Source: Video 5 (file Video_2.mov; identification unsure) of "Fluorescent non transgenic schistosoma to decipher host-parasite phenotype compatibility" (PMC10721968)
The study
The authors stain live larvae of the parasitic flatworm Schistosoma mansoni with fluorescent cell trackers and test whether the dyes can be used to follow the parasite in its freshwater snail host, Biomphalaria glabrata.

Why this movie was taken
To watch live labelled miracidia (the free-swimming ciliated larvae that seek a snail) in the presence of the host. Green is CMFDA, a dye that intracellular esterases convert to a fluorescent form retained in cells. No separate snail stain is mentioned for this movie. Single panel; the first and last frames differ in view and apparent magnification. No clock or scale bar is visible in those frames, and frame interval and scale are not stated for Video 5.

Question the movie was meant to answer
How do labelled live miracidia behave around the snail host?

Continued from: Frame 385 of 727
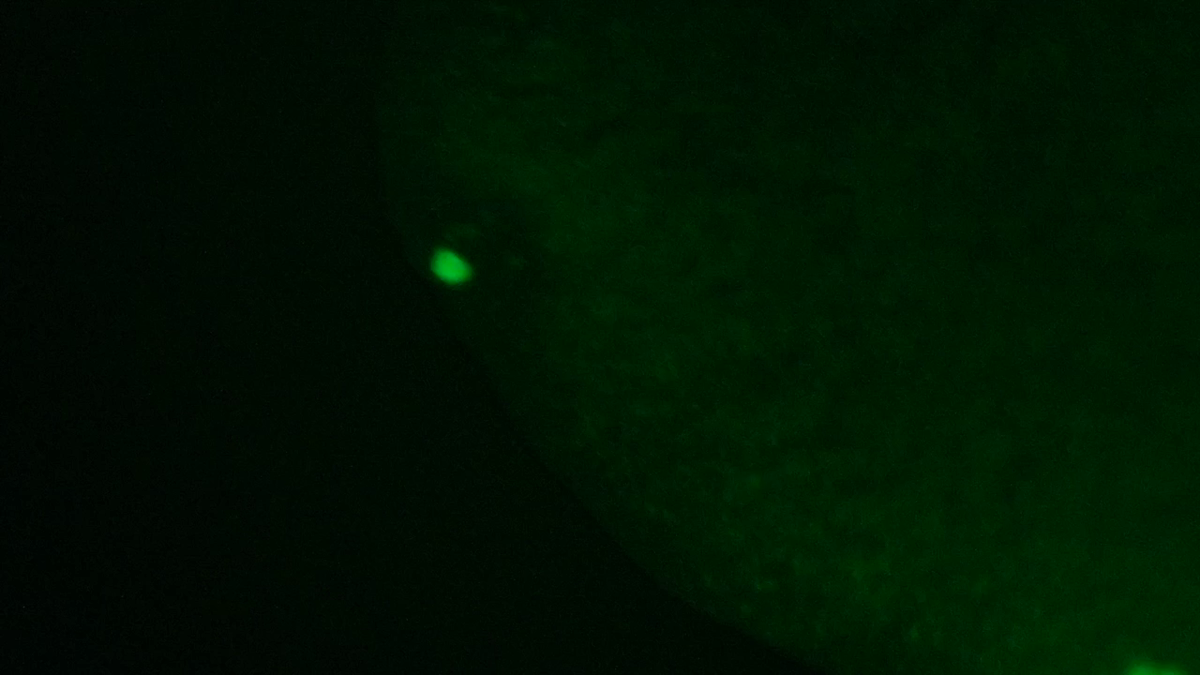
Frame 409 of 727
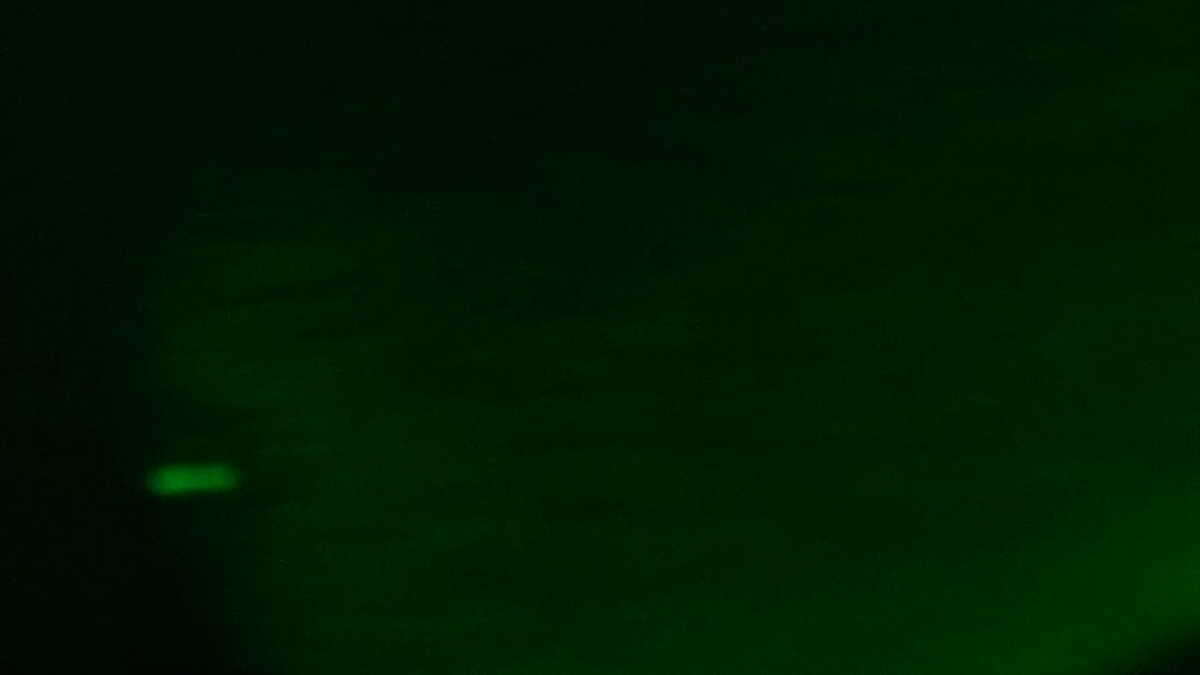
The snail's lobe is carrying the miracidium through a fast, curving sweep, and the larva keeps its grip, which further supports firm attachment. The lobe starts slowly, turns its path, then speeds up. The larva stays almost flush with the margin throughout, beside the same dark tissue patch.

Its apparent stretching into a rod is motion blur rather than muscular lengthening. The rod's long axis follows each change in direction of travel, and the skin texture streaks the same way. This strengthens the earlier blur reading and suggests that no free shaft has swung out, although such a fast sweep could hide a small one.

The second larva leaves view as the lobe shifts, about as expected if it is fixed to the same skin, so its absence does not show detachment.

The first larva's dimming also fits light spread by blur, not sinking or dye loss. Whether the snail's foot muscles or handling drives the sweep is unclear, and entry remains unproven.

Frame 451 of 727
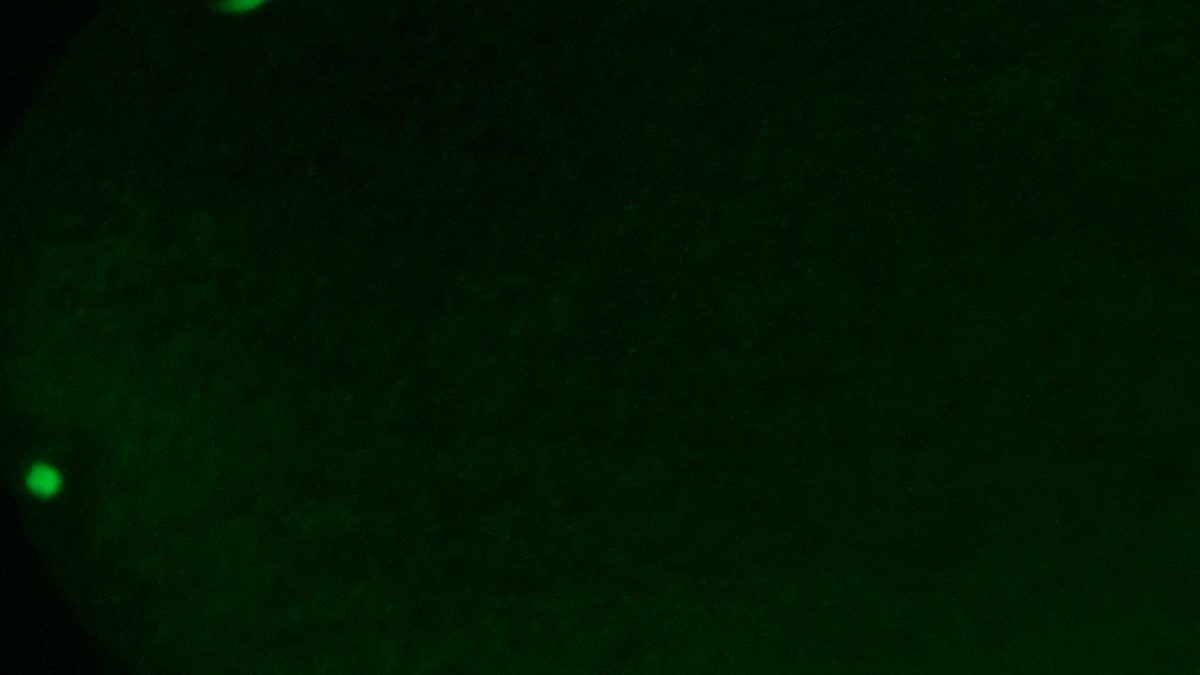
The miracidium has come through the sweep with its grip and its compact, contracted-looking form intact. As the lobe slows, the larva shortens from a dim rod to a bright, nearly round body about as wide as the rod was, confirming that the stretching and dimming were motion blur. It still lies just inside the snail's margin beside the dark patch, with no free shaft and no clear inward movement. It may be partly embedded or an attached larva seen end-on; entry remains unproven.

The snail is probably moving by itself. Its opposite edge first advances into view and then withdraws while the skin under the larva shifts much less, so the lobe bends, turns or changes shape, presumably by muscle acting against fluid-filled tissue. Handling alone fits less well.

A second labelled body, probably a miracidium, appears over or under the lobe at the edge of view. The first larva's slight shift does not readily explain its arrival, so it may be swimming or creeping independently; whether it is the earlier neighbour is unclear.

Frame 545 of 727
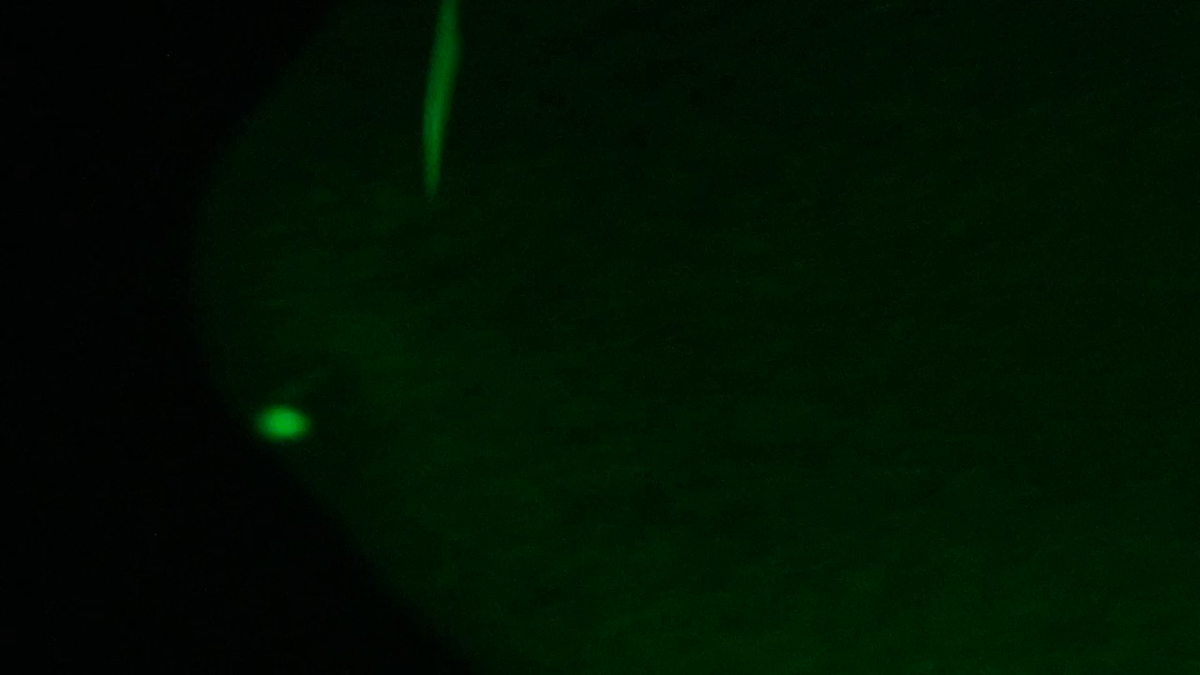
The miracidium keeps its grip while the snail's lobe moves back into view, and it now looks more like a contracted larva than one seen end-on. It remains just inside the margin within its dim zone. A free-swimming larva crossing the lobe gives a comparison: its slender body is nearly three times as long as the attached larva at its roundest, but clearly narrower. An uncontracted larva seen end-on should be no wider than that swimmer, whereas the attached one is about half as wide again. Circular and longitudinal muscles could convert one shape to the other without any of the body being buried. The tissue shows no dim zone along the swimmer, so the zone is not simply produced by a bright larva overlapping the snail.

The earlier second body shifts toward and past the margin independently of the attached larva, so it was probably swimming or creeping. The later swimmer crosses by roughly 0.7 to 1.1 of its own body lengths between successive recorded images, without visibly settling, so nearness to the host does not ensure attachment.

The lobe's flank straightens beside the attached larva, probably through snail muscle contraction or turning. A faint streak extends inward from near the larva; it could be a skin fold, shed material or blurred larval tissue, but is not evidence of a penetration track. Entry remains unproven.

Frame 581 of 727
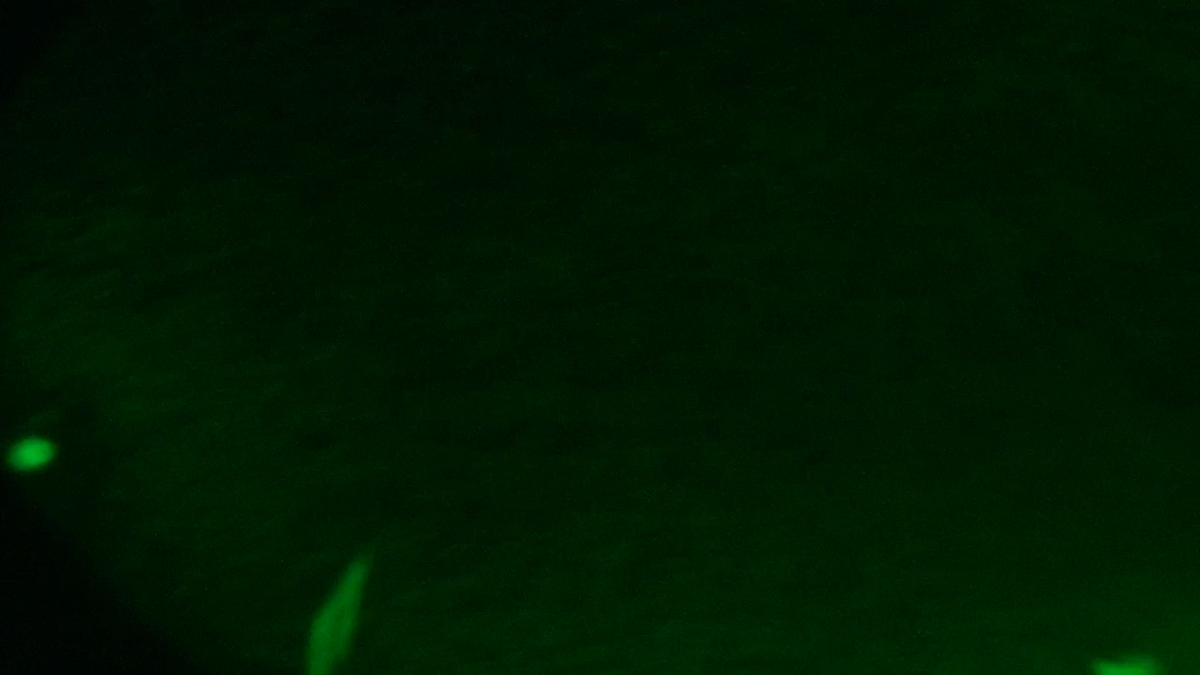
The miracidium stays fixed to the snail's skin through two further quick shifts of the lobe, with a slower partial return between them. It draws into a short rod only during the fast phases and is compact again at each pause, still just inside the margin within its dim zone. The faint streak beside it reappears at these pauses in the same position, so it is probably a skin fold or adhering material rather than blur. No inward movement shows entry.

Other larvae remain free. One glides past in open water along its own long axis, as expected from ciliary swimming, and leaves without turning to the nearby host. Later, a spindle-shaped larva overlaps the lobe and another bright body, probably a larva, appears farther along; contact is unresolved for both. The spindle is dim as well as broad, so movement has probably widened its image and it says little about the attached larva's shape.

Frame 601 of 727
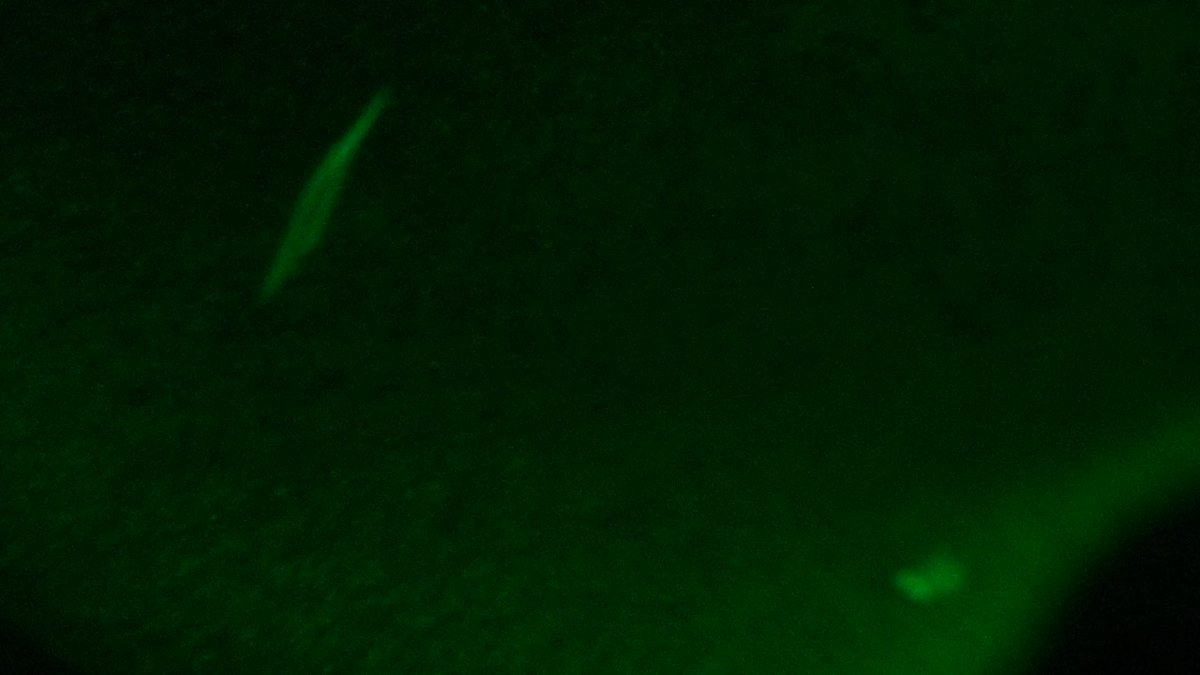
A free miracidium is moving in a stop-and-go way over or under the snail, which fits exploratory swimming but not settling. It first advances and turns, blurring broadly, then holds almost still as a thin rod before darting roughly along its own axis, much farther than the host shifts, as ciliary propulsion would produce. During the pause the snail and the larva farther along the lobe keep shifting, and that farther larva is smeared while the free one stays sharp. The free larva was therefore probably not gripping the skin as it paused. Its final lengthening and dimming are probably blur.

When sharp, this larva is over twice as long as the attached one but narrower, as expected if the attached larva is contracted rather than seen end-on.

The attached larva leaves view as both flanks of the lobe shift the same way, so detachment is not shown. The farther larva stays inside the opposite margin and looks bent or two-lobed; it may be attached and flexing, but entry is not evident.

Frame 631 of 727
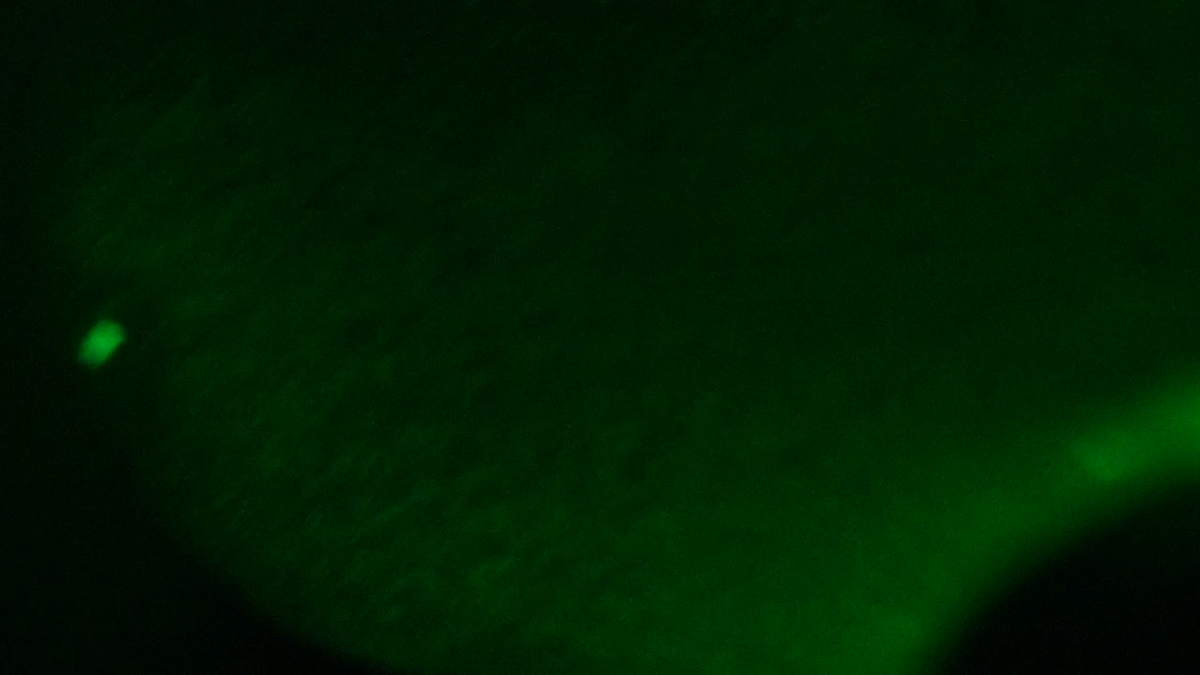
The attached miracidium has kept its hold, since it returns with the lobe as the snail swings back. It lies at the same margin inside its dim zone, and is nearly round as the lobe slows. Its short-rod form before and after follows the direction in which the skin texture streaks, so this is motion blur rather than muscular lengthening. It sinks no deeper, so entry remains unproven.

The free miracidium swims on along its own axis and leaves view, slender again, without having settled.

The farther larva travels with the snail, as an attached one would, and turns diffuse and dim. It is probably being carried out of focus, although tissue covering it would look similar. The snail's opposite margins move closer together near the end, and this larva comes to lie in a narrowing band of tissue. The lobe is therefore probably turning or contracting by its own muscles.

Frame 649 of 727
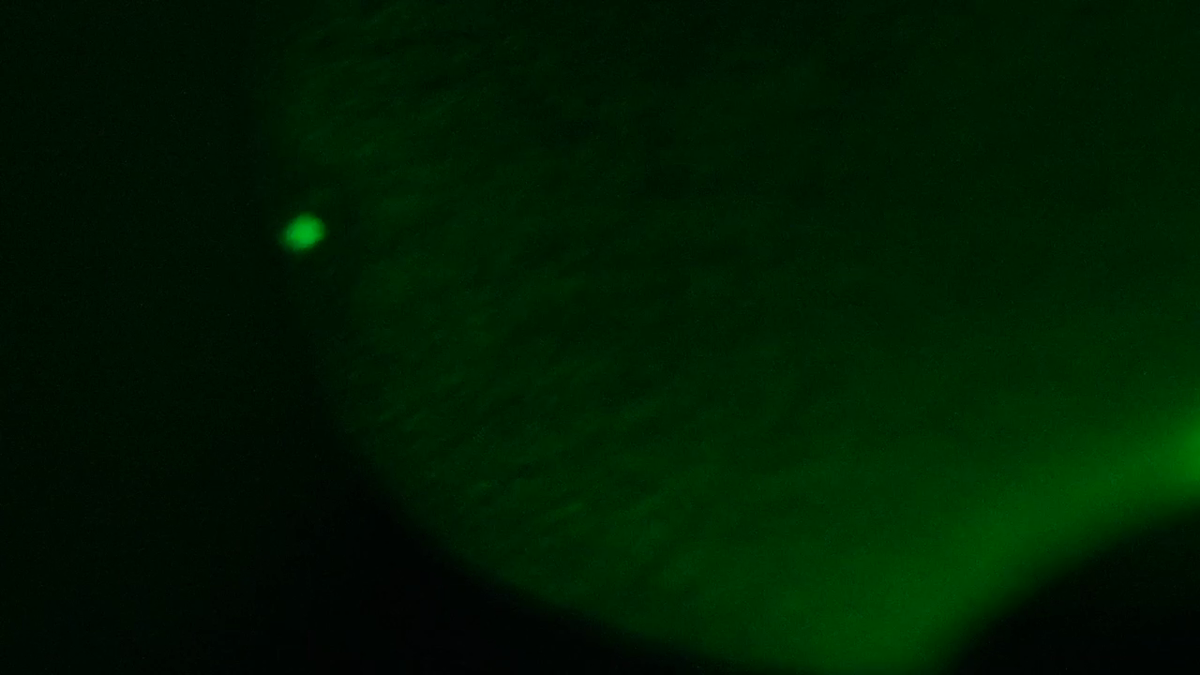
The snail is drawing in or turning its lobe, with the miracidium still fixed to its skin. The flank carrying the larva sweeps toward the opposite, concave margin, which moves much less, so the lobe appears to narrow by roughly a tenth between them. Moving the whole snail or the view would shift both margins equally. Body-wall muscle acting on fluid-filled tissue is therefore the likelier driver, although a tilt in depth could look similar.

The attached larva is a rod during the sweep, aligned with the direction of travel like the streaked skin texture, and nearly round when the lobe slows. It is again just inside the margin within its dim zone, neither released nor visibly deeper, so entry remains unproven.

The farther larva reaches the edge of view with its tissue, consistent with attachment.

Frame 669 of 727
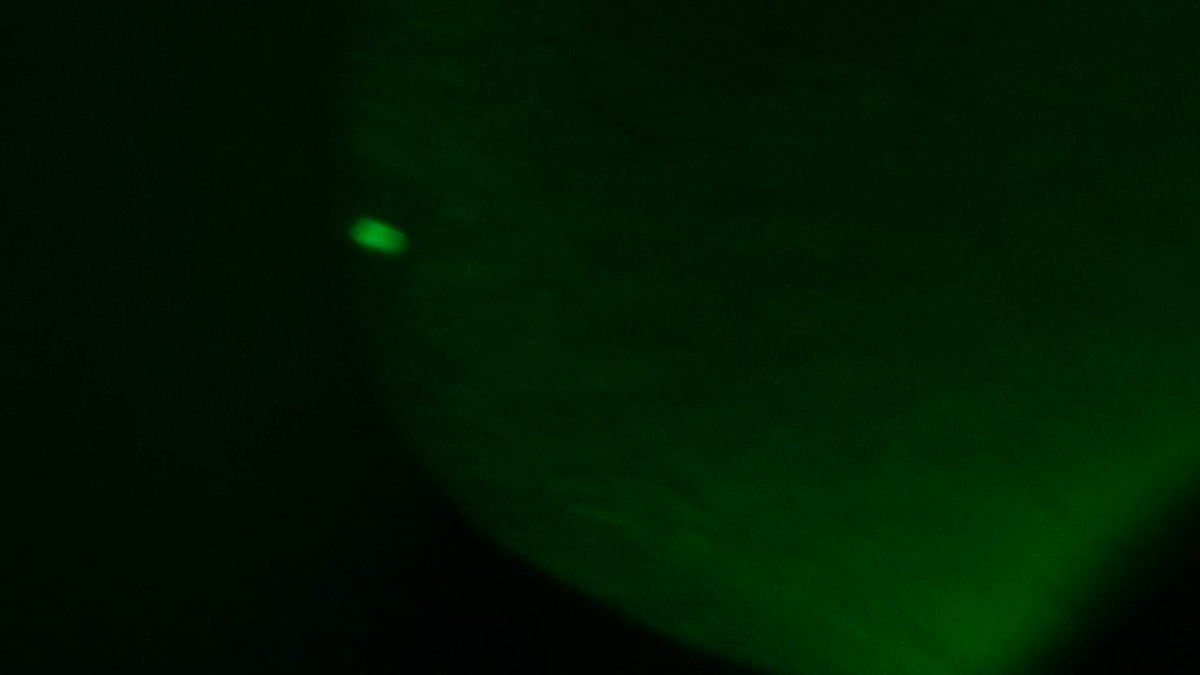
The snail's lobe is flexing again, and the miracidium stays fixed to its skin. The lobe first shifts slightly outward. The larva's flank then creeps back while the tissue beside the concave margin stays almost still, and finally both sides sweep the same way, faster. The attached flank and concave margin end displaced by about the same amount, so the slight narrowing is not kept. The concave margin also looks steeper and straighter by the end. Muscle bending or rotating the fluid-filled body fits this best, with tilt in depth as an alternative.

A bright, diffuse zone beside that margin comes into view and leaves again with the host's movement. It is much broader than the larva, so it is probably thick or folded autofluorescent tissue, although out-of-focus larvae there cannot be excluded; it does not show spreading dye.

The attached larva is nearly round during the slow phase, and its final rod follows the direction of travel, as blur would. It goes no deeper, and no other larva is clearly seen.

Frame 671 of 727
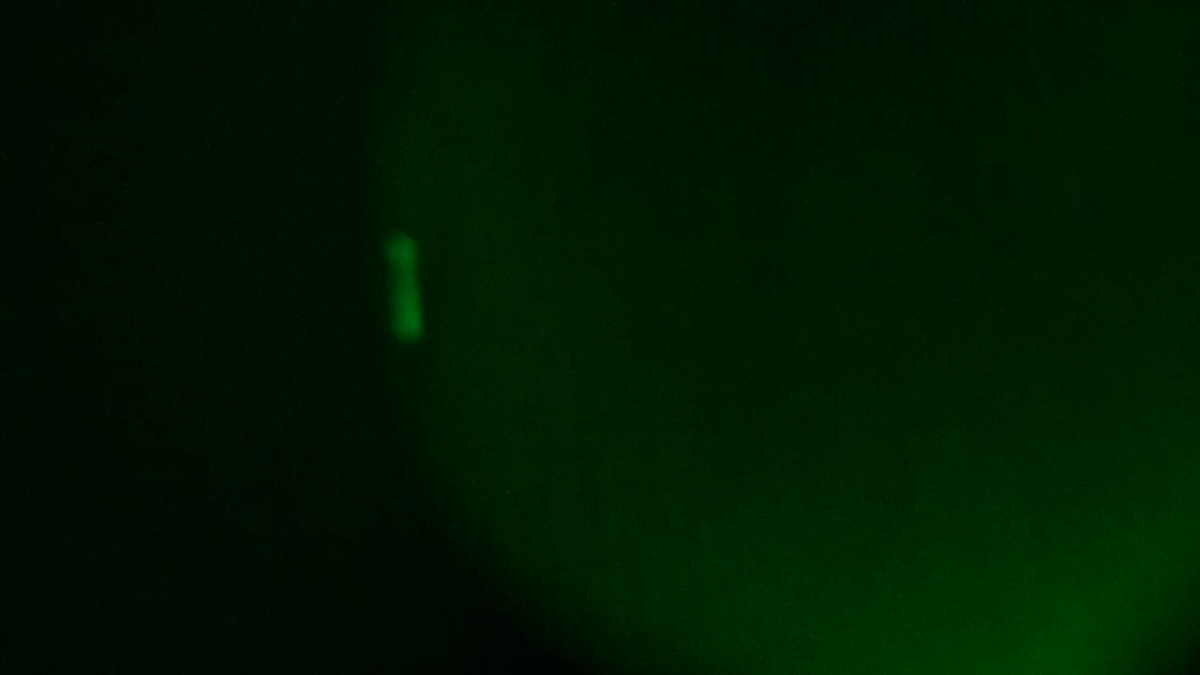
The snail's lobe jerks as one piece in a new direction, and the miracidium goes with it, still held just inside the margin. Only two frames separate these views, but the sideways drift has become a fast shift almost along the larva's flank. That flank, the rounded end of the lobe and the concave margin with its diffuse glow are all displaced by about the same amount in the same direction. Unlike the earlier narrowing, this step therefore gives no sign of local body-wall contraction. The snail may have pulled its whole body with larger muscles, or the dish or view may have been moved.

The larva's long, dim rod is motion blur, since it follows the new direction and the skin texture has smeared away. Its brighter ends suggest that the larva lingered at the start and finish of the jerk, rather than becoming dumbbell-shaped. It shows no release, and blur this strong would hide any small inward movement, so entry remains unproven.

